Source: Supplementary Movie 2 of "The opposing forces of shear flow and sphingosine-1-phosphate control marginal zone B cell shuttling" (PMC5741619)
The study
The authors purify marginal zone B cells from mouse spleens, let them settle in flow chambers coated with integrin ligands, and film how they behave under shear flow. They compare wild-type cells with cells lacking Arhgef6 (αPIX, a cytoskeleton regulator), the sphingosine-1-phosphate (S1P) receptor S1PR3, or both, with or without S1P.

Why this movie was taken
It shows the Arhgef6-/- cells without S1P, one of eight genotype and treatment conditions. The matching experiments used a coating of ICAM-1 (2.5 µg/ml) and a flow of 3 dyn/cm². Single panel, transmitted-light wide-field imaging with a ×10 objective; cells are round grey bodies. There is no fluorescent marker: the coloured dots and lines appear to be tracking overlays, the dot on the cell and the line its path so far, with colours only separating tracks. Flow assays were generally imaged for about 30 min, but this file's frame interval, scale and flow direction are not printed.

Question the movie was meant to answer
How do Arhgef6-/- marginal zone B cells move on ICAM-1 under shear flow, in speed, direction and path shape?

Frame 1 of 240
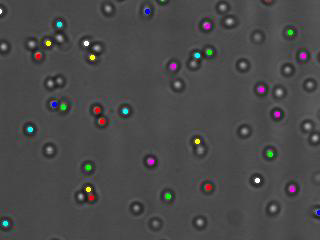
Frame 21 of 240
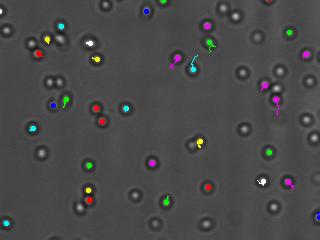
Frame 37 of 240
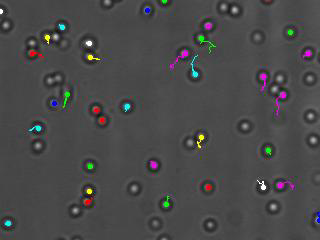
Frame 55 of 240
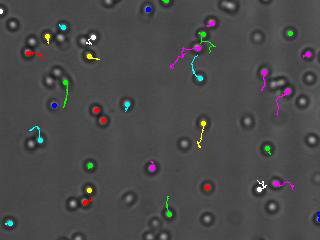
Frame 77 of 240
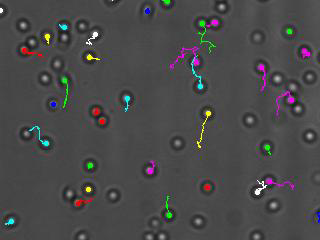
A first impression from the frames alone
The farthest-travelling cells go mostly across the stream, although the population is biased upstream. Frames show that the three longest net journeys are mainly sideways: two drift up while crossing and one drifts down. Unattached blurs put the flow on the up-down axis, so these cells migrate largely perpendicular to it. The upstream excess comes from many shorter moves. Inference: flow may bias which way a new front forms, while a persistent cell is governed more by its own front and only weakly steered by drag. Mean upstream displacement would merge these two behaviours. With three cells this may be chance.

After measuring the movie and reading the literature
Three longest sideways journeys, not repeated elsewhere
In one film the three immune cells that ended farthest from their start travelled mostly across the flow, but in none of five sister films were the three farthest all sideways, so this is most likely chance rather than a rule.

Marginal zone B cells lacking Arhgef6 crawl on ICAM-1 while fluid runs from top to bottom. The first reader saw that the three cells ending farthest away had gone sideways, and proposed that persistent cells follow their own front and are barely steered by flow.

The three journeys are real: 3 of 3 moved more across than along the flow (82 left and 36 up, 73 right and 46 up, 64 left and 30 down, in pixels). Still cells do not drift. The population leans upstream, 28 of 38 movers. The flow axis rests on the authors' statement, because my pixel test was inconclusive.

One test went against my first explanation. I had blamed the field edge, since three upstream cells left through the top. A simulation using measured steps shows that edges matter little: the all-sideways outcome stays at 1.5% of runs. A shuffle gives p=0.0046. Within this field the pattern is therefore unusual, though the question was chosen after seeing it.

It does not repeat. In 0 of 5 sister movies are the top three all sideways; 6 of 15 cells are. The paper's matching plot for these cells, Supplementary Fig. 9 at 2.5 ug/ml, has its long tracks mainly upward, and Figs 6a and 7a show long tracks in several directions in wild-type and mutant cells. Within the film, 6 of the 8 farthest 60-frame runs point upstream, although 4 of 8 of the 120-frame runs are sideways.

The mechanism is not supported. Across the four movies without S1P, the farthest 60-frame runs are more upstream-aligned than the rest (0.53 against 0.28). Cells heading sideways next turn toward upstream by 18 degrees on average, and still by 13 degrees in the straighter ones. Persistent cells are steered. Their turning is numerically smaller, but the intervals overlap and straight paths turn less by definition. One of the three cells turned away from upstream, two toward it. Movie 2 alone is too small to settle this, straightness does not clearly go with upstream heading, and in the two S1P movies the farthest runs lean sideways if anything. Front formation and drag cannot be tested: there is no front marker and no zero-flow movie.

The paper plots tracks and reports averages. Upstream steering of T cells on ICAM-1 and perpendicular crawling of neutrophils are known. I conclude that the observation holds for three cells in one film, most likely by chance, and that the rule drawn from it does not; a weak version in persistent Arhgef6-/- cells remains possible at about one in ten.

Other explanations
(1) Persistent cells are only weakly steered, the first reader's idea (about 12%). For: turning toward upstream is numerically smaller in straight pieces (13 vs 23 deg) and far movers (13 vs 21 deg); the red cell turned away from upstream (-17 deg, 8 steps); within-movie rarity. Against: intervals overlap, straight pieces turn less by definition, turning stays above zero in them, magenta and yellow turned toward upstream by 16 and 10 deg (8 and 7 steps), so 2 of 3.
(2) A lateral mode special to Arhgef6-/- cells (about 6%). For: a far-left track leaves the Fig. 7a Arhgef6-/- plot. Against: Supplementary Fig. 9 Arhgef6-/- at 2.5 ug/ml has its long tracks mainly upward; Fig. 6a has a wild-type sideways one and Arhgef6-/- tracks in all directions; Movie 4, also lacking Arhgef6, has 1 of 3 lateral.
(3) Field-edge loss as the main cause (about 4%). For: three upward cells left through the top. Against: simulation above.
(4) Drift or tracking error (about 1%). Against: two trackers agree, still cells do not move, cells continuous by eye.
(5) Flow not vertical (about 1%). My pixel test was inconclusive; authors state flow in every movie comes from the top and plots draw it so.

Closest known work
Nearest opened: PMC10651737 (review, passages): T cells on ICAM-1 go upstream, a detached uropod proposed to steer passively like a wind vane (citing Valignat 2014, not opened), and neutrophils can crawl perpendicular to shear (citing Phillipson 2009, not opened). Same: upstream steering on ICAM-1; perpendicular crawling exists. Differs: other cells; the passages read do not relate direction to distance travelled.
PMC5741619 (source, passages and figures opened): same cells; bias reported, sideways tracks plotted, not analysed by distance.
PMC8058417 (passages): front- or rear-attached states give upstream or downstream phenotypes; no lateral class in those passages.
PMC6527389 and PMC13741953 (search abstracts only): upstream migration on ICAM-1 in T cells and KG-1a.
Left as new: nothing established; the three-cell pattern itself was not found in print but does not repeat.

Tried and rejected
Edge loss as a main cause: simulated and mostly rejected (400 runs, steps resampled in speed classes and left-right mirrored; heterogeneity in persistence within a class is not kept). Flow axis from blurs: inconclusive. The colour-dot tracker left false stationary tracks on line ends, so population figures use a ring-based tracker; its tracks are fragmented and include some halo detections, so counts are track pieces and runs under 4 px were dropped in a check. The pooled 60-frame correlation of distance with upstream heading fell from 0.29 to 0.12 [0.01-0.22] after that filter.
Movie 2 alone does not order persistence cleanly: up 0.65, lateral 0.44, down 0.53, and downstream-heading cells turned away from upstream there (-24 deg).
By-product: turning toward upstream is absent in the two S1P movies (-0.2 deg [-8.7, 9.4]), but it was also unresolved in Movie 3 (14.9 [-12.0, 36.4]); one movie per condition.

